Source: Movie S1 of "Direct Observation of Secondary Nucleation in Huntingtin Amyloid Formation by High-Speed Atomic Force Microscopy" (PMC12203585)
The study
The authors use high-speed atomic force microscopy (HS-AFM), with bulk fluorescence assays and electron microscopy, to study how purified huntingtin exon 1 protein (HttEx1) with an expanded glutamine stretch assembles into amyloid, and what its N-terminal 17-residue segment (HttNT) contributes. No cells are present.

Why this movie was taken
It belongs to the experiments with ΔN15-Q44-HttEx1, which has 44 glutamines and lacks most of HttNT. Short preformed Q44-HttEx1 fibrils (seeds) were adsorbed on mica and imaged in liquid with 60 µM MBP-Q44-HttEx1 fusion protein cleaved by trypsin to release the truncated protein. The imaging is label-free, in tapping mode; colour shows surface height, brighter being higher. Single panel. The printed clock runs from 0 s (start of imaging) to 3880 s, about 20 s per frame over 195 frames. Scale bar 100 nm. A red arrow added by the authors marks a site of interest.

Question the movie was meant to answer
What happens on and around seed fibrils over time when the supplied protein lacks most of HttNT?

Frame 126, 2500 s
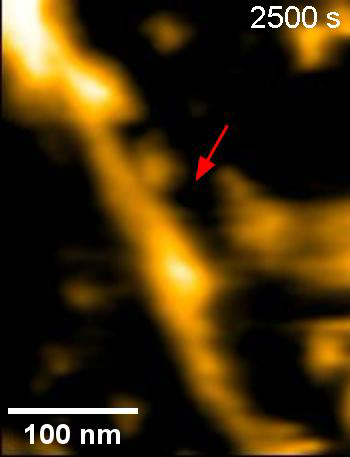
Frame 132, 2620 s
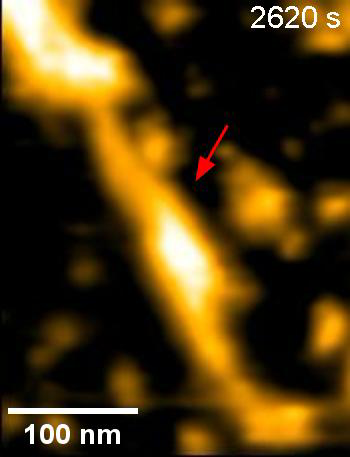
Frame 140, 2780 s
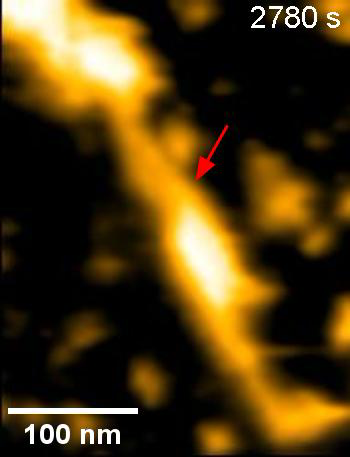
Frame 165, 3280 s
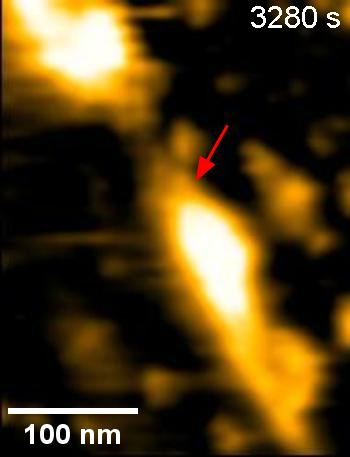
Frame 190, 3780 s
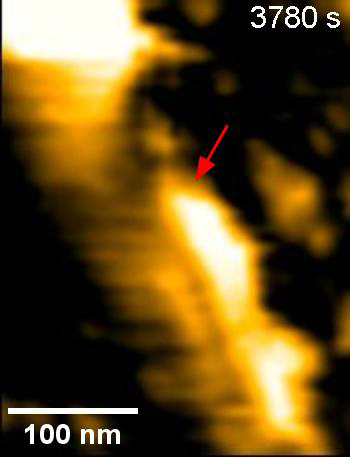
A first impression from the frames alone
Thickening keeps a roughly fixed upper boundary and spreads mainly toward the newly grown end. Seen: the tall segment begins around the original seed end. From 2200 to about 3640 s its upper boundary stays at a similar distance from the lower spur, while the tall region reaches further along the distal shaft, up to the lobe in taller frames (3100, 3200, 3540, 3640 s). Inference: the shaft grown from protein lacking most of HttNT may accept side addition more readily than the neighbouring seed shaft, or a second filament started near the junction and grew one way. The seed-to-new-growth junction would then mark a surface difference. Field height fluctuates and saturates, so apparent spreading is partly a threshold effect, and the older seed also thickens.

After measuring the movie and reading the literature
Second fibril layer grows mainly one way
In one fibril, a second layer of huntingtin amyloid starts next to the old seed tip and for about 19 minutes spreads several times faster towards the new end than back over the seed, which fits a secondary fibril the authors already marked and gives no evidence that newly grown fibril is a better surface.

The question is whether a tall segment on a huntingtin fibril spreads one way because fibril grown from truncated protein is a better surface than the seed. The tests that would decide this, truncated seeds and many marked junctions, are not available. I have one event.

After drift correction on background particles, I plotted ridge brightness along the fibril with the lower spur as zero. The seed tip sat 57-68 nm below the spur for 800 s, then grew out of the field. Thickening began at about 70-75 nm, at or just past the old tip. It rose abruptly at 2180-2200 s while seed shaft and a nearby particle hardly changed.

Over eight threshold and brightness-matching choices, from 2120 to 3260 s the distal edge advanced 5.0-6.4 nm/min and the upper edge moved 0.8-1.25 nm/min towards the spur. The one-sided spread is therefore real in this event and not only a threshold effect. The boundary is near-fixed only until about 2920 s. It later moves from 53 nm (3400 s) to 21-30 nm (3680-3800 s), so late growth also goes over the seed.

The distal rate overlaps the 6 +/- 1 nm/min the paper gives for six secondary fibrils of truncated protein. The simplest account is a secondary fibril with one fast and one slow end. The authors mark this site as secondary nucleation on new growth, write that one end occasionally does not elongate, and draw one-way growth in Figure S5. They also say growth is typically bidirectional. A single filament with unequal ends is inferred, not resolved.

The surface-difference idea fares badly. Figures S5 and S8 show one-way growth and nucleation on new growth with full-length protein, where seed and shaft are chemically alike. In Movie S2 the tall core forms on the seed, both new ends stay thinner, and the core's lower edge moves only about 1 nm/min. In Movie S1 the upper seed also thickens. Movie S2 may be a crop of the same recording: x drift agrees (r = 0.93), y drift less well (0.42). It is weak as a control.

Two caveats remain. Material beside the shaft vanished just before onset, so a landed aggregate could have begun the layer. The first small excess, at 2120 s, coincides with an imaging change seen in both movies.

Related Abeta42 work shows growth along seed sides, and hydrophobin ends switch between growth and pause. What is left as new is an end-by-end rate for one event, not a mechanism.

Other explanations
1. Newly grown truncated shaft accepts side addition better than seed (about 0.05). For: onset at or just past the old tip, faster spread over new shaft. Against: in S2 at 2160 s the seed region reads 746-756, the new lower shaft 441, the new upper shaft 293, and the lower edge moves about 1.0 nm/min over 2120-3380 s; S1's upper seed also thickens strongly; the S1 zone later moves towards the seed; full-length protein, where seed and new growth match, also shows one-way growth and nucleation on new growth (Figures S5, S8). The deciding tests, seeds made from truncated protein and many marked junctions, cannot be run here.
2. Gain, tip or display artefact making the whole effect (about 0.05). For: brightness changes are partly shared by S1 and S2 (frame-difference r = 0.41 at zero lag) and S2 brightens sharply at 2100-2120 s, when S1's lump first exceeds the seed. Against: the larger 2180-2200 s rise is local and the asymmetry survives eight normalisations. Saturation inflates apparent width.
3. A preformed aggregate or loose filament landed on the shaft, onset only (about 0.15). For: smeared material at the right edge fell from 212 to 102 between 2080 and 2120 s and the onset is abrupt. Against: later spread is gradual. Not separable from nucleation at 20 s per frame.
4. Several secondary fibrils, or merging with the distal lobe (may coexist). For: the lower-edge jump at about 3100 s and merging after about 3520 s. Against: spread from 83 to 131 nm came earlier.

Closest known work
Nearest: PMC12203585 (source, opened at many passages and figures). Same event, matching rate, one-way growth drawn and nucleation on new growth shown. Left as new: an end-by-end rate for this one event and its late upward movement.
PMC10288637 (opened at passages): two-colour dSTORM of Abeta42; aggregates form and grow along seed sides, then detach; cross-seeded end growth was polarised. Different protein; no one-sided spread from a junction in the passages read.
PMC12912973 (opened at passages): HS-AFM of hydrophobin RolA; ends switch between growth and pause, bundling doubles elongation; reviews polarised growth of Abeta, alpha-synuclein and Sup35. Different protein.
PMC11506133 (opened at passages): liquid AFM of Abeta42 secondary nucleation at non-periodic fibril sites; concerns site choice, not direction.
PMC6320987 (search result only, not opened): lysozyme fibrils with alternating thickened and normal areas, read as secondary nucleation.

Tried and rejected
Centroid tracking locked on the scale bar and fibril and a 22 px search range was too small; both replaced. A global gain step as sole cause of onset was rejected for the local 2180-2200 s rise, though the first small excess at 2120 s coincides with a shared imaging change. My first S2 reading, a stalled lower edge without drift correction, was corrected to slow movement of about 1.0 nm/min. My single distal rate of 6.1-6.2 nm/min was widened after varying the matching.

